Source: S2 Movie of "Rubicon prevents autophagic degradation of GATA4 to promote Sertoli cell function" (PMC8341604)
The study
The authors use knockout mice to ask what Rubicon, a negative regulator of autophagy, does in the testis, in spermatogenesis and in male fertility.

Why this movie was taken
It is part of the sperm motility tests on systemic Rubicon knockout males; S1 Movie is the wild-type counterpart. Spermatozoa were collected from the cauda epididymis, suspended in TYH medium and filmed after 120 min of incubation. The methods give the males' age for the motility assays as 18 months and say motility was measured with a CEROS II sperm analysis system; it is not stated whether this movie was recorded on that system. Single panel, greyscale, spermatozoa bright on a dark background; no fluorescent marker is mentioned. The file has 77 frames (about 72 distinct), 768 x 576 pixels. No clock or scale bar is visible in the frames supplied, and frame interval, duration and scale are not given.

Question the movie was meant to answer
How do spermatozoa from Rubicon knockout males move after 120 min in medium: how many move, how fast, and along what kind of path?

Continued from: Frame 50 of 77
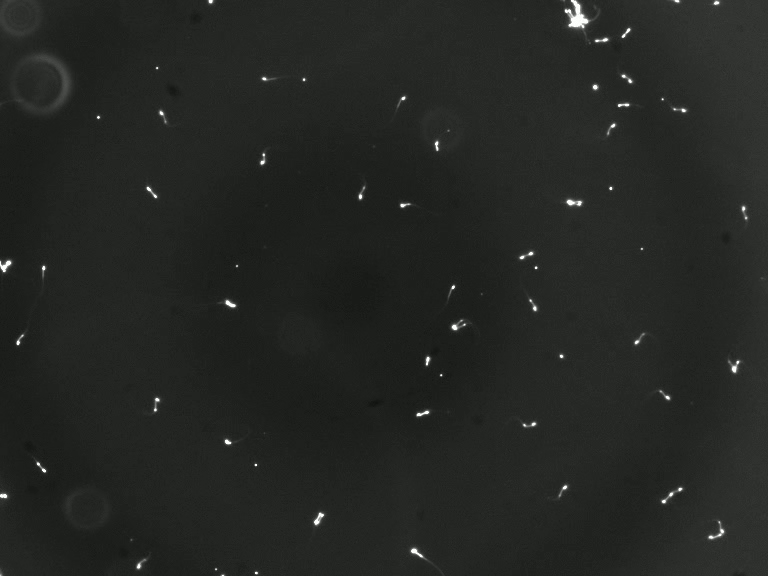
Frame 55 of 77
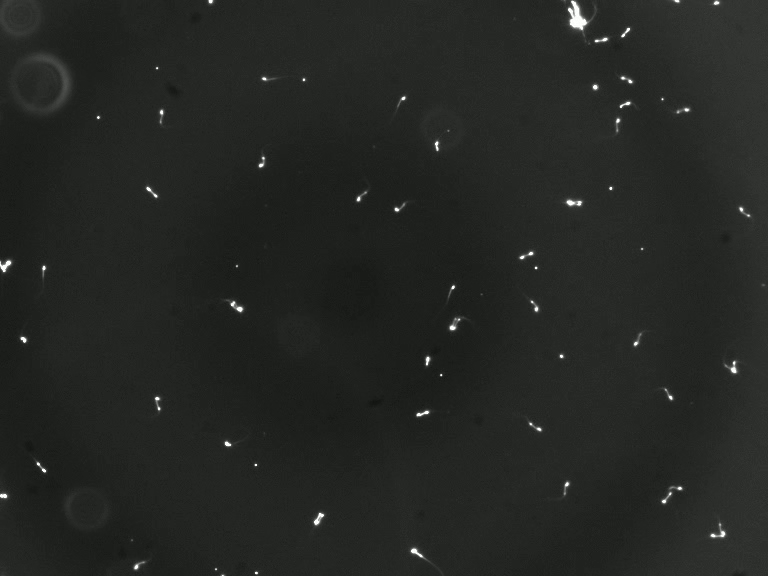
The replay continues through the beats of frames 8 to 13, and the two central single sperm again differ in kind. One swings its midpiece by roughly 20–25°, partly returns, then swings again: about three frames per cycle, for just under half a head-plus-midpiece length of head travel. Its neighbour keeps turning slowly in one direction with little head travel. That slow swing is the cell's heading changing, probably because its beat is biased to one side, so it isn't evidence of a slower beat.

The advancing pair gains about three-quarters of a length, both while its midpieces are merged and after they splay, so its thrust doesn't depend on either posture.

A lower cell gains nearly half a length while its axis swings by about 40°. The margin cell with a long, straight tail becomes compact within one frame, by bending or rolling; this is the event already seen at frame 12. Another pair keeps rotating, its midpieces swinging round by about 30°. Many dumbbells and straight-tailed cells remain unchanged, still probably immotile.

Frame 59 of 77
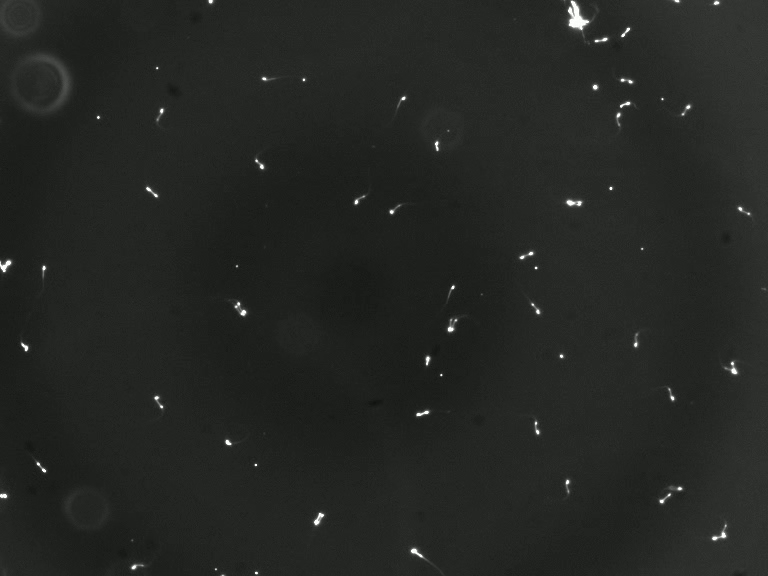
The left-margin sperm reopens from its compact phase, first into a hook, then toward a straighter midpiece, while its head gains about half a head-plus-midpiece length. This is the same reopening as at frames 13 to 17, so it confirms that the compact shape is reversible but not that it recurs; only one such event has been recorded.

Elsewhere, bending mostly redirects these knockout sperm. An upper cell sweeps its midpiece one way by about 60° with little head travel, continuing a rotation it never reverses for long. A lower cell swings by over 45° while its faint tail keeps the old line, so the new bend again starts near the head. Near the clump, another cell swings steep, level, then steep again in successive frames, on top of a steady turn; this fast flicker is probably the flagellar beat, close to the sampling limit, and the slow turn its net effect.

The pair that was travelling gains about a third of a length, its midpieces splaying, merging and splaying again, while one central sperm gains a similar distance. Several dumbbells and straight-tailed cells remain unchanged, still probably immotile.

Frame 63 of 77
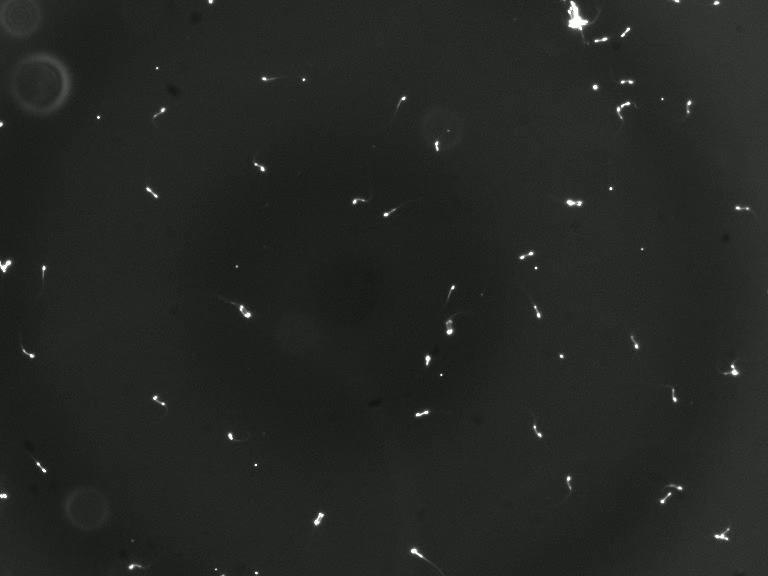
The most active knockout sperm show how a beat pushes the head around as well as forward. The left-margin cell reopens from its hook until its midpiece is nearly straight, bends sharply close behind the head, then straightens again within one frame. Its head zigzags as it gains about two-thirds of a head-plus-midpiece length, as expected when flagellar bending makes the head recoil sideways. These are the strokes of frames 17 to 21 again, with one picture that the first pass skipped.

Elsewhere, single sperm turn about 30° one way, in small steps, around nearly fixed heads. Because this turning carries on through the whole run without swinging back, it is rotation of the cell, not a slow stroke, and it doesn't show that these cells beat at a different rate.

One central single sperm gains about 40% of a length as its flagellum straightens; its neighbour keeps its hook and turns. The travelling pair gains about 0.3, its midpieces merging and then parting. Several dumbbells and straight-tailed cells remain unchanged, still probably immotile.

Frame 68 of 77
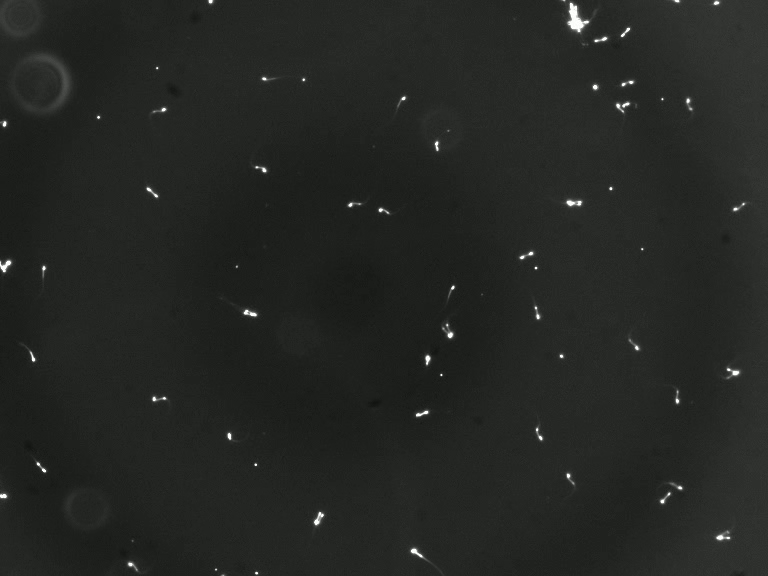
The motile knockout sperm start new bends near the head and pass them tailward. The right-hand central single sperm stays nearly straight through frame 65. By frame 67 its midpiece has swung to the other side while its faint principal piece keeps the old line, and one frame later that old line is no longer visible. Its head moves a little over 0.4 of a head-plus-midpiece length, partly sideways. This is the same reversal as at frames 24 to 26, and a repeated and a skipped picture fall within it here, so its speed can't be judged. Its neighbour keeps its hook and creeps forward about a third.

The travelling pair gains about a third of a length while its midpieces narrow from an open loop almost into a rod and its axis turns by roughly 35°, so it is following a curved course.

Several sperm nearer the margin turn by 30–45° with little head travel, each still in its own established direction; some go clockwise and others anticlockwise, so no current is turning them. Many dumbbells and straight-tailed cells remain unchanged, still probably immotile.

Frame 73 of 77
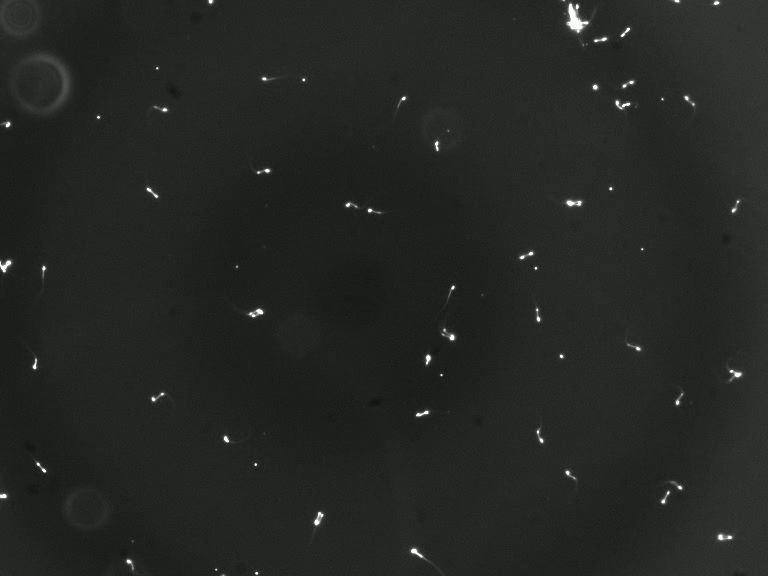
Thrust pays off best in the right-hand central single sperm, which gains about two-thirds of a head-plus-midpiece length and closes on its slower, still-bent neighbour. Its flagellum is nearly straight at frame 70, bends sharply at 71 while the head stalls, and is straight again by 73 as the head moves on. The sharp bend at 71 was skipped when this stretch, frames 26 to 30, first played, so it is a new detail: progress comes mainly as a bend unwinds, again with an apparent cycle of about three frames, although aliasing remains possible.

The travelling pair advances nearly half a length and turns by roughly 30°, its midpieces merged at first and then reopening. The turn is in the same direction as the last one, so the pair is tracing a smooth curve. A beat biased to one side would do that, and joined cells may be unable to roll freely and even the bias out.

Several sperm nearer the margin turn by another 30° with little travel. Many dumbbells and straight-tailed cells hold position and shape, still probably immotile.

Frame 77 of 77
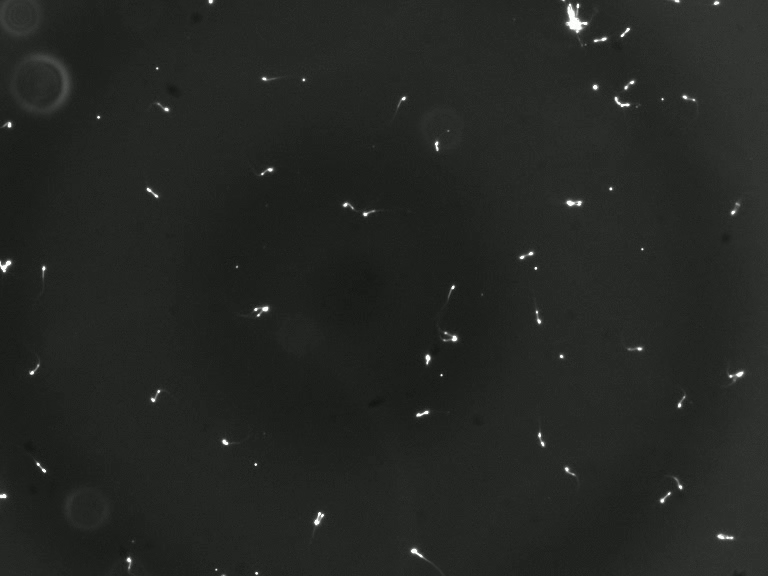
Bending comes before most of the thrust in the left-margin sperm: its head barely advances as the midpiece bends sharply at frame 74, moves forward as the midpiece straightens by 75, then shifts sideways by 77 as the midpiece swings about 30°. The right-hand central sperm gains just under 40% of a head-plus-midpiece length, partly sideways, as its midpiece swings across. The travelling pair gains about 40% while its midpieces splay. A lower-left cell turns about 30° more in its usual direction around a nearly fixed head. Several dumbbells and straight-tailed cells never visibly change and are probably immotile. The replay ends here, partway through the run.

Overall, dynein and ATP supply still support bending in about half of these knockout sperm. Three or so turn that bending into travel of two or more lengths during the run, while about half of the moving cells mainly rotate in place, as a one-sided beat or a lightly attached head would make them. Sampling and the lack of scale prevent a true speed or a firm call on hyperactivation, and only the wild-type comparison could link this to Rubicon loss.

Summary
Mature mouse sperm swim when dynein slides axonemal microtubules and bends travel down the flagellum. In this run the beating knockout sperm swing the midpiece first and the principal piece follows (clearest at frames 24–28). They divide into two behaviours. A few travel: the central single sperm and one head-joined pair go about three head-plus-midpiece lengths between frames 3 and 44, and a left-margin cell about two and a half. About half of the moving cells instead rotate steadily one way, through more than 100° and some beyond 200°, yet end within one length of their start.

The file is a loop of one short run. A pass takes 42 frames: frames 43, 44 and 45 are the same moments as 1, 2 and 3, frame 55 is frame 13, and frame 77 is frame 35. The jumps at frames 3 and 45 are rewinds, and frames 45–77 replay earlier beats apart from a few pictures the first pass skipped.

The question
Partly. About 21 of roughly 40 single sperm and pairs move. The rest hold still, most with no detectable movement of their visible tails, so they are probably immotile and not merely stuck.

True speed can't be given without frame interval or scale. The wild-type movie loops a similar short run with cells at the same apparent size, so rough comparison is possible if it was filmed at the same rate. There, about 35–40 of 59 move, with a median net travel of about 1.7 head-plus-midpiece lengths against about 0.75 here; 13–15 exceed two lengths against 3 here. The fastest knockout cells nearly match the fastest wild-type cells, so the difference lies more in how few travel. Wild-type midpieces also curl more deeply. That suggests less effective, perhaps less hyperactivated, swimming without Rubicon, but it is one field per genotype and the difference in travel is statistically borderline.

Paths are of two kinds: wavy or gently curving forward tracks, and rotation in place.

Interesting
1. Steady one-way rotation is the commonest movement here (frames 3–44). It fits a lopsided beat with the head lightly attached or circling tightly; mouse sperm tethered at the head spin this way in other work (PMC4354980). Wild-type sperm do it too, but proportionally less often (about 6–8 of 35–40 movers, against 10–11 of 21). High confidence in the rotation, low in the cause. Test: film longer at high frame rate in a non-stick chamber and score head attachment and bend asymmetry.

2. Several sperm are joined head to head, and one pair travels although its midpieces repeatedly splay and close (frames 3–44), while another only rotates. In other work, joined mouse sperm sometimes progressed faster than single ones (PMC4354980). I'm confident of the travel, less of any benefit. Test: track pairs against singles in both genotypes.

3. Many sperm carry a bright spot at the far end of the midpiece, in both beating and still cells. Wild-type sperm show it as well, so it isn't evidence of a Rubicon-specific defect. It may be a cytoplasmic droplet, which most mouse cauda sperm carry (PMC3796460), or the midpiece end itself. Test: high-magnification DIC or electron microscopy with counts in both genotypes.

